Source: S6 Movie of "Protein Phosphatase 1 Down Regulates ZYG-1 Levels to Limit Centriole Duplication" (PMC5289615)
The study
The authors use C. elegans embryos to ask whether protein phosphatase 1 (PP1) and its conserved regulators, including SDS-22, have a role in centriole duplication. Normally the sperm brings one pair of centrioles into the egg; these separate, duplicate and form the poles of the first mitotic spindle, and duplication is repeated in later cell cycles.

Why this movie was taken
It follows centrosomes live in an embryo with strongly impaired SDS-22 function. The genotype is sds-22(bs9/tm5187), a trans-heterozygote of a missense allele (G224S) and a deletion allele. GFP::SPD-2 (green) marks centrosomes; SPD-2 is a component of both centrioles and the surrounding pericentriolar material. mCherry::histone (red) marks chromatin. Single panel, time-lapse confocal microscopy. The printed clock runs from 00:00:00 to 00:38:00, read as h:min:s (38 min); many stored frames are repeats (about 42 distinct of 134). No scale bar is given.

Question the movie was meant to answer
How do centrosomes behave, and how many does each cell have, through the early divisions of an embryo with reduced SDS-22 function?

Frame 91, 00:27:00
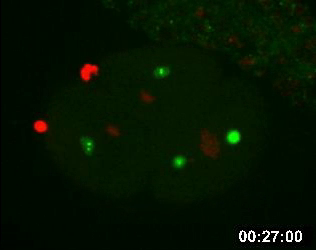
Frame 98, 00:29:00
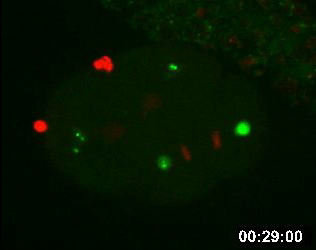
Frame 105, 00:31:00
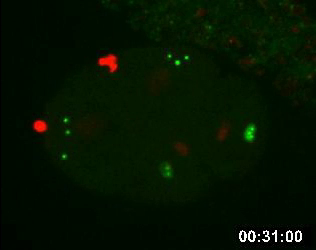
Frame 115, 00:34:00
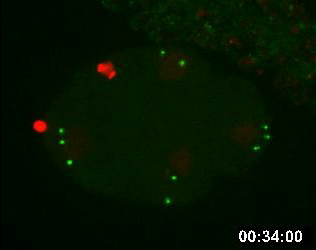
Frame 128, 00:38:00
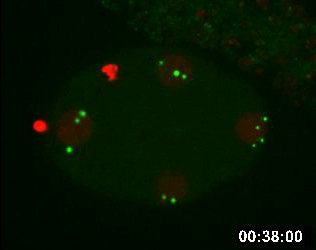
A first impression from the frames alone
Excess centrosomes fall into close groups: pair plus single in the three-focus cells, pair plus pair in P2. In ABa three foci emerge at 28 min. By 29-30 min a bright focus and a dimmer one stay together while the third moves away. That pair closes and opens repeatedly (close at 33, apart at 34, close at 35, apart at 36, close at 38) but stays on one side of the nucleus, opposite the single. ABp also shows two close foci and one distant focus at 35-38 min, and P2 shows two doublets at 36 min. Normal SPD-2 foci at this stage are two units that part. Inference: each group may descend from one centriole released at mitotic exit. A second duplication round by one centriole (2+1) or by both (2+2) would then explain the pattern more simply than one mother carrying two or three daughters. The pairing could also be tethering or early clustering that rescues bipolarity.

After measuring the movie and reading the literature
Extra centrosomes sit in pairs, origin unproven
In worm embryos lacking a phosphatase helper, extra centrosomes often sit as a pair plus a single or as two pairs, but other affected cells show them evenly spaced or pairing only late, so the pattern does not tell us which centriole made them.

The test that would decide origin, labelled old centrioles tracked in 3D, cannot be run on these files. What follows is about spacing.

When sds-22 function is low, some poles of the second mitosis release three or four centrosomes instead of two. The first reader saw a pair plus a single in ABa and ABp, and two pairs in P2, and suggested that one or both released centrioles had been copied twice.

The grouping is partly real. In ABa the same two foci stay closest at 10 of 10 time points from 29 to 38 min, with the third 13-32 px from the nearer. P2 shows a clean 2+2 at 2 of 5 time points. ABp is weaker: three foci are equally spaced at 31-33 min and a pair appears later. EMS, with a normal two, also goes from 25 px apart to 9.5 px, so projected closing is ordinary. Three random points look like 2+1 43% of the time, and a simple persistence null keeps one closest pair in 10-31% of runs at 4-6 px steps. One ABa cell is not proof of a bond.

Other cells are mixed. S7 ABa has three equally spaced foci at four time points, then a pair forms and shares a spindle pole; one focus jumps about 32 px in a minute, so which two pair is uncertain. S5 has one cell with 2+1 at one time point, and a posterior cell with three foci and no pair. Any three-centrosome cell that builds a bipolar spindle ends as 2+1, whatever the origin.

The source paper addressed origin. SIM of other sds-22 embryos found mothers with more than one daughter and no mother-daughter-granddaughter arrangements; reduplication stays open as a possible contributor. That is close to the reader's refutation condition, though by light microscopy and not at these poles. Fig 5A prints the arrangement without describing it.

The best reading, about 65%, is release of extra daughters followed by uneven separation and positioning. This mechanism is inferred. Pericentriolar remnants may hold doublets together: in normal embryos separation depends on forces on that material. The nearest outside case, ssna-1, shows a third focus beside one of two, by fragmentation.

One residue: both sds-22 P2 cells with four foci form doublets, and in the one that could be followed, one doublet's members grow while the other's fade. The paper already marks that delayed couple. Two cells cannot show that members are siblings.

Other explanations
1. Second duplication by one (2+1) or both (2+2) centrioles, the reader's idea: about 12%. For: ABa pair 10 of 10; 2+2 in 2 of 2 P2 cells with four foci. Against: equal early spacing in ABp and S7 ABa, no pair in S5 posterior cell, no granddaughter arrangements by SIM (authors cannot rule out a contribution). Pairing does not discriminate: one mother with two daughters can also give 2+1.

2. Doublets held by shared pericentriolar remnants: about 40% as proximate cause in P2; compatible with the main explanation, so not additive. For: P2 foci emerge inside stretching remnants; in C. elegans separation depends on forces on the disassembling material (PMC3722485). Not tested here.

3. Early separation of newly made mother-daughter units in P2: about 10%, P2 only. For: lower doublet resolves at 33-34 min; S7 P2 doublets open at frames 11-13. Against: three foci already at 30 min.

4. Fragmentation as in ssna-1 (PMC12141670): about 5%. Against: raised ZYG-1 and SIM triplosomes in the source.

5. Projection or chance alone: about 15% for ABa and ABp. EMS closes similarly; the persistence null gives 10-31% at 4-6 px steps. Less likely for P2 at 36-37 min.

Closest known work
PMC5289615 (source, opened): nearest. Same movie and phenotype; tests origin by SIM and favours extra daughters. Left as new: only the measured spacing of foci, and the possible doublet behaviour in 2 P2 cells.
PMC12141670 (opened, SSNA-1): nearest outside paper. A third GFP::SAS-7 focus often arises next to one of two in telophase, then multipolar spindles. Same: 2+1 look in early C. elegans embryos, reduplication considered. Differs: shown to be fragmentation.
PMC3722485 (opened): pericentriolar material and cortical forces control centriole separation; proximity controls duplication licensing. Gives a way to hold foci together; not about excess ZYG-1 in the passages read.
PMC5714490 (opened): FZR-1; no extra centrosomes with the SAS-5 KEN-box mutation in the passage read.
PMC6422193, PMC4802056 (not opened, abstracts only): clustering of supernumerary centrosomes in cancer cells.

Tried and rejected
Closeness as proof of sibship: rejected after the EMS control, the random-point null, the persistence null, S7 ABa and the S5 posterior cell. Brightness to assign origin: rejected; the ABa difference vanishes within minutes and depth is unknown. A first attempt at the S5 posterior cell used a wrong box and was repeated correctly. S5 ABp-position automatic picks include noise peaks of 25-40 grey levels; only frame 25 was used, checked by eye. S7 ABa picks in frames 14-18 split saturated discs and were not used as counts. S4 and S8 not scorable. Missing: 3D tracking at about 10 s, labelled old centrioles, microtubule depolymerisation, wild-type SPD-2 movie at the four-cell stage.

